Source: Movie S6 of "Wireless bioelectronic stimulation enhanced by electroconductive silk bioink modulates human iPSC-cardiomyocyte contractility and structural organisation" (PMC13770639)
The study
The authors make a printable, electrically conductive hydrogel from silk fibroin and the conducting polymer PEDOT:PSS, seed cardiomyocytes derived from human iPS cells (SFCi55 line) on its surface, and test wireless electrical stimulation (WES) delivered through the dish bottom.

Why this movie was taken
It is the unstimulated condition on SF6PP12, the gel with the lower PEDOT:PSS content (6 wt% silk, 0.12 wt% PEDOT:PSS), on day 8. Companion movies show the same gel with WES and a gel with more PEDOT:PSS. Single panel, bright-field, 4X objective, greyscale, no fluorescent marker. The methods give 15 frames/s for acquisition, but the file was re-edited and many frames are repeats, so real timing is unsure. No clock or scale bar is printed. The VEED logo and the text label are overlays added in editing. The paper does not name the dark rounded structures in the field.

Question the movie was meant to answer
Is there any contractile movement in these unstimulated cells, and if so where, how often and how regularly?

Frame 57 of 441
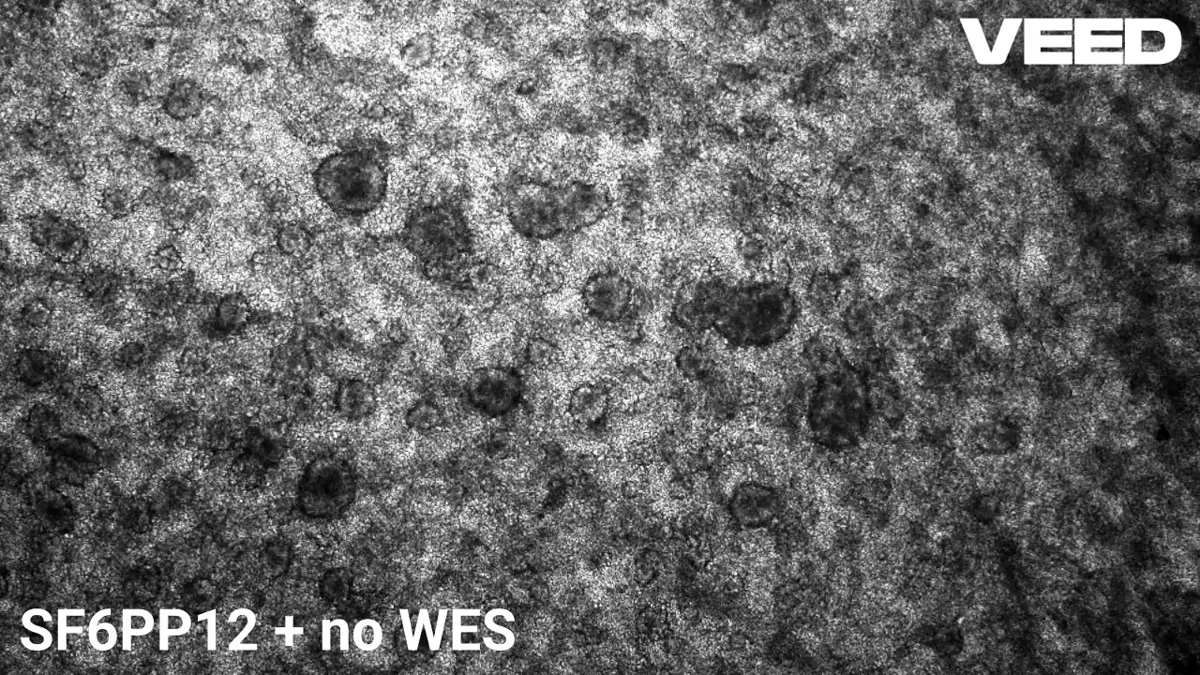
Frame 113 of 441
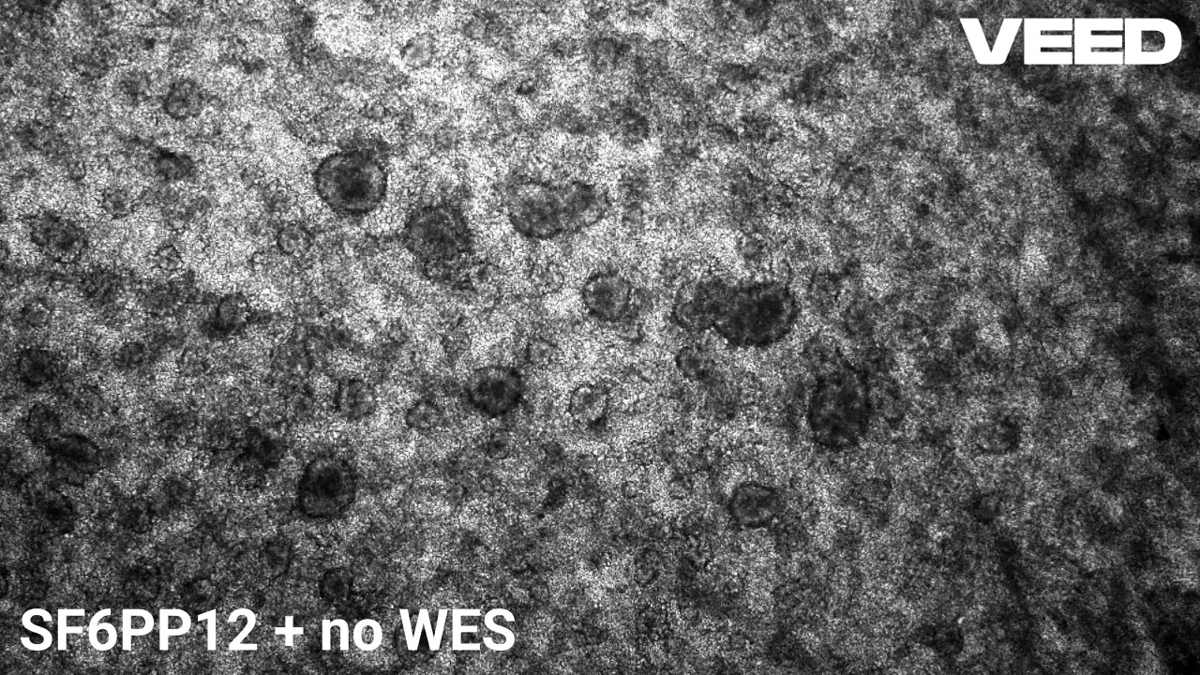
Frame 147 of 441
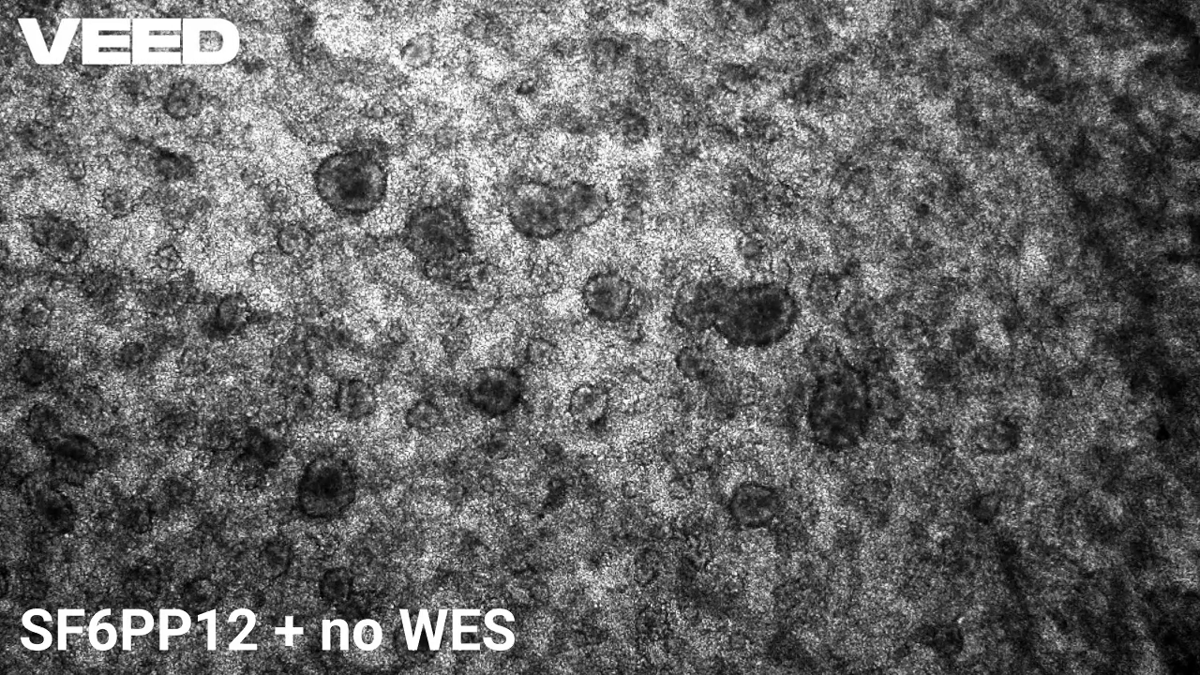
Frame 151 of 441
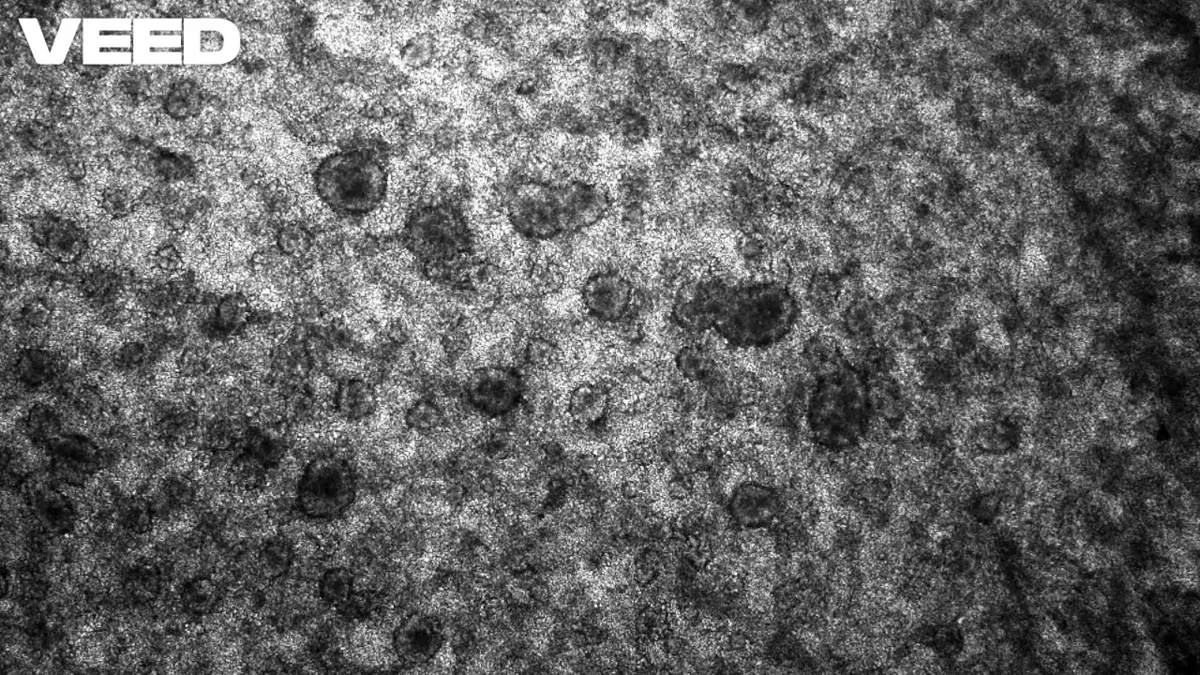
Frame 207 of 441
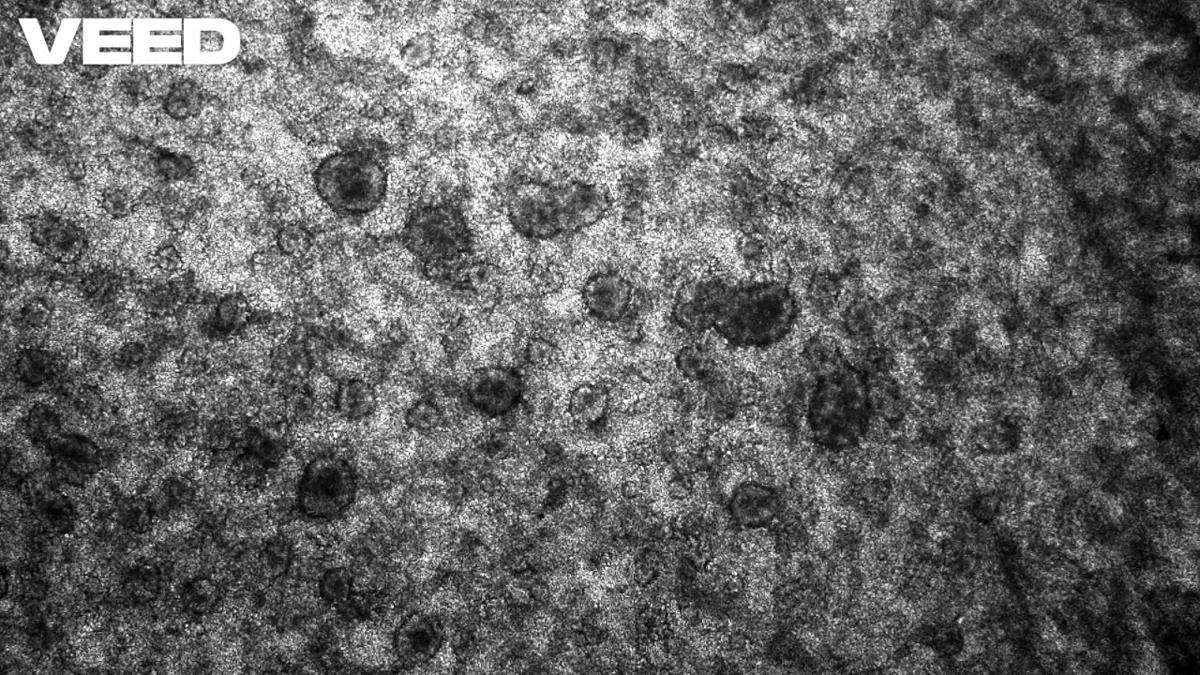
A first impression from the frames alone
Scattered groups may be drawing together into one volley: fast ones slow down and slow ones speed up. Logged onsets for the centre, crowded group, cluster above it, cored cluster and patch span about 47 frames in the first full round (117 to 164), and about 30 in the next two (246 to 276, 370 to 400). The last interval of each mobile group moves toward the central value of about 124: the patch goes from 103 to 120, the cluster above the crowded group from 132 to 120, and the crowded group from about 137 to about 129. Independent drift would not need fast and slow groups to change in opposite directions toward a common value. Weakly coupled oscillators are known to do this. The notes read the closer timing as passing drift. The sample is two or three intervals per group, timing is quantised to about four frames, and the second central onset is logged as 241 in one note and 246 in the summary.

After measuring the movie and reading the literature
Heart-cell clumps pass in time, without proven locking
Five clumps of beating human heart cells on an unstimulated gel do beat closer together over three rounds, but nearly all of that comes from one clump, other clumps pass each other without changing pace, and three rounds are too few to show that they adjust to one another.

First, what could not be tested: whether these clumps influence each other. That needs a longer record or a coupling blocker, and there are three rounds.

The timing holds. In the one movie that shows it, five named groups fired over 47, 30 and 28 frames, and the patch's interval rose from 107 and 101 to 121. Two logged values were wrong: the second central onset is 241 and the central interval 127-128.

The meaning is much weaker. Without the patch the span is 31, 30, 28. Of three groups said to move toward the common interval, the cluster above overshot it, and the crowded group fell further behind the centre (13, 24, 27 frames). Two unlisted groups close on the centre at intervals of 142-158 frames, which is drift; others move away.

Several measurements go against me. Over the 13 of 18 sites with a beat in every round, lag spread fell to 0.63 of its start. Independent trains do that in about 3% of draws, or 0.5% for a cleaner subset, and the calcium field does it in 10 of 253 windows. Of 715 overlapping five-site sets, 410 narrowed by at least 40%, more than simulated independent fields give. In the cleanest traces 5 of 8 interval pairs moved toward the centre.

Against reading this as coupling, the narrowing depends on which sites are kept. With all beats it is P=0.07-0.20, without the patch 0.08, and coherence at the three central beats is flat: 0.27, 0.28, 0.27. Intervals did not depend on phase (n=36, p about 0.55), a test with 92% power for a 20-frame pull but 55% for 10. Over all 21 interval pairs, 10 moved nearer and 11 away. Changes as large as the patch's are common in the calcium movie: 85 of 379, in 43 of 71 sites. The patch was due before the centre fired, so that beat did not cause its delay; late stimuli shorten the cycle in human spheroids.

The same-condition calcium movie shows coherence 0.100 against 0.104 expected for unrelated sites, lower late than early. With WES, 21 of 22 sampled sites fired within 5-7 frames, so the tracking method can see locking; the sample differs, so this says nothing about cause.

The paper's text reports rates and calcium delays, not convergence; Fig. 7 could not be viewed. Independent spheroids overtaking each other in phase are already described (PMC8313529). I commit to drift plus selection at about 80%, with independence inferred, not shown.

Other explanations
1. Weak field-wide coupling (first reader): about 8%. For: the lag-spread tests above (P about 0.03). Against: flat coherence, no phase dependence, crowded group's lag grew, 10 of 21 interval pairs only. A pull under about 10 frames per beat would be missed.
2. Local coupling or one-off reset of the patch (1 group, 1 interval): about 8%. For: the 16-frame delay is real, and the patch fired 14 frames after the centre. Against: extrapolation puts it due at about 366, before the centre fired at 369, so that central beat did not cause the missed due time; in human cardiac spheroids late stimuli shorten the cycle (PMC12900431). The jitter of the patch itself is known from only three intervals.
3. Editing or codec artefact: under 1% for the patch change, since the centre holds 127 and 128. It may explain the reader's 241/246 conflict (inference).
4. Mechanical tugging through the gel: a possible means for 1 or 2, untested. Displacements are below about 0.7 px.

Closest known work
Nearest: PMC8313529 (opened, passages). Two human iPSC cardiac spheroids beat independently without compression, one phase repeatedly overtaking the other, and lock when compressed together. Same: separate clumps passing in phase. Differs: one pair, long record, imposed link, true locking. What is left as new here: nothing established; only an unproven narrowing over three rounds.
PMC8178324 (opened): hES clusters synchronise after contact and separate again. Differs: direct contact.
PMC517946 (opened): rat myocytes synchronise within 90 min of contact.
PMC12900431 (opened): phase response curves of hiPSC-CM spheroids, used to judge the patch delay; spontaneous rate there varied by about 18.5% over an hour or more.
PMC3123623, PMC5684290: search openings only.

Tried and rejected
Raw variance and displacement maps were swamped by logo and label and then masked. Low-quality sites (e.g. 754,136; 502,132) not used. Site grouping into 18 was done by hand, with neighbours possibly linked; a check repeats with one per neighbourhood. Order shuffling of the four groups gives as much narrowing in 67% of draws, but it fixes the final span where the whole sequence is used, so it speaks only to mean periods and is dropped as evidence for independence. "Next interval nearer a reference period" in S10 (49.8%) is a weak test because the references are arbitrary. Pairwise phase dependence in S10: p<0.05 in 7.6% of near and 6.9% of far pairs, so no distance effect, though the test is slightly liberal. S10: 73 sites, 71 after removing double-detected beats; some neighbouring sites may be one clump. S8 gave only slow drift.

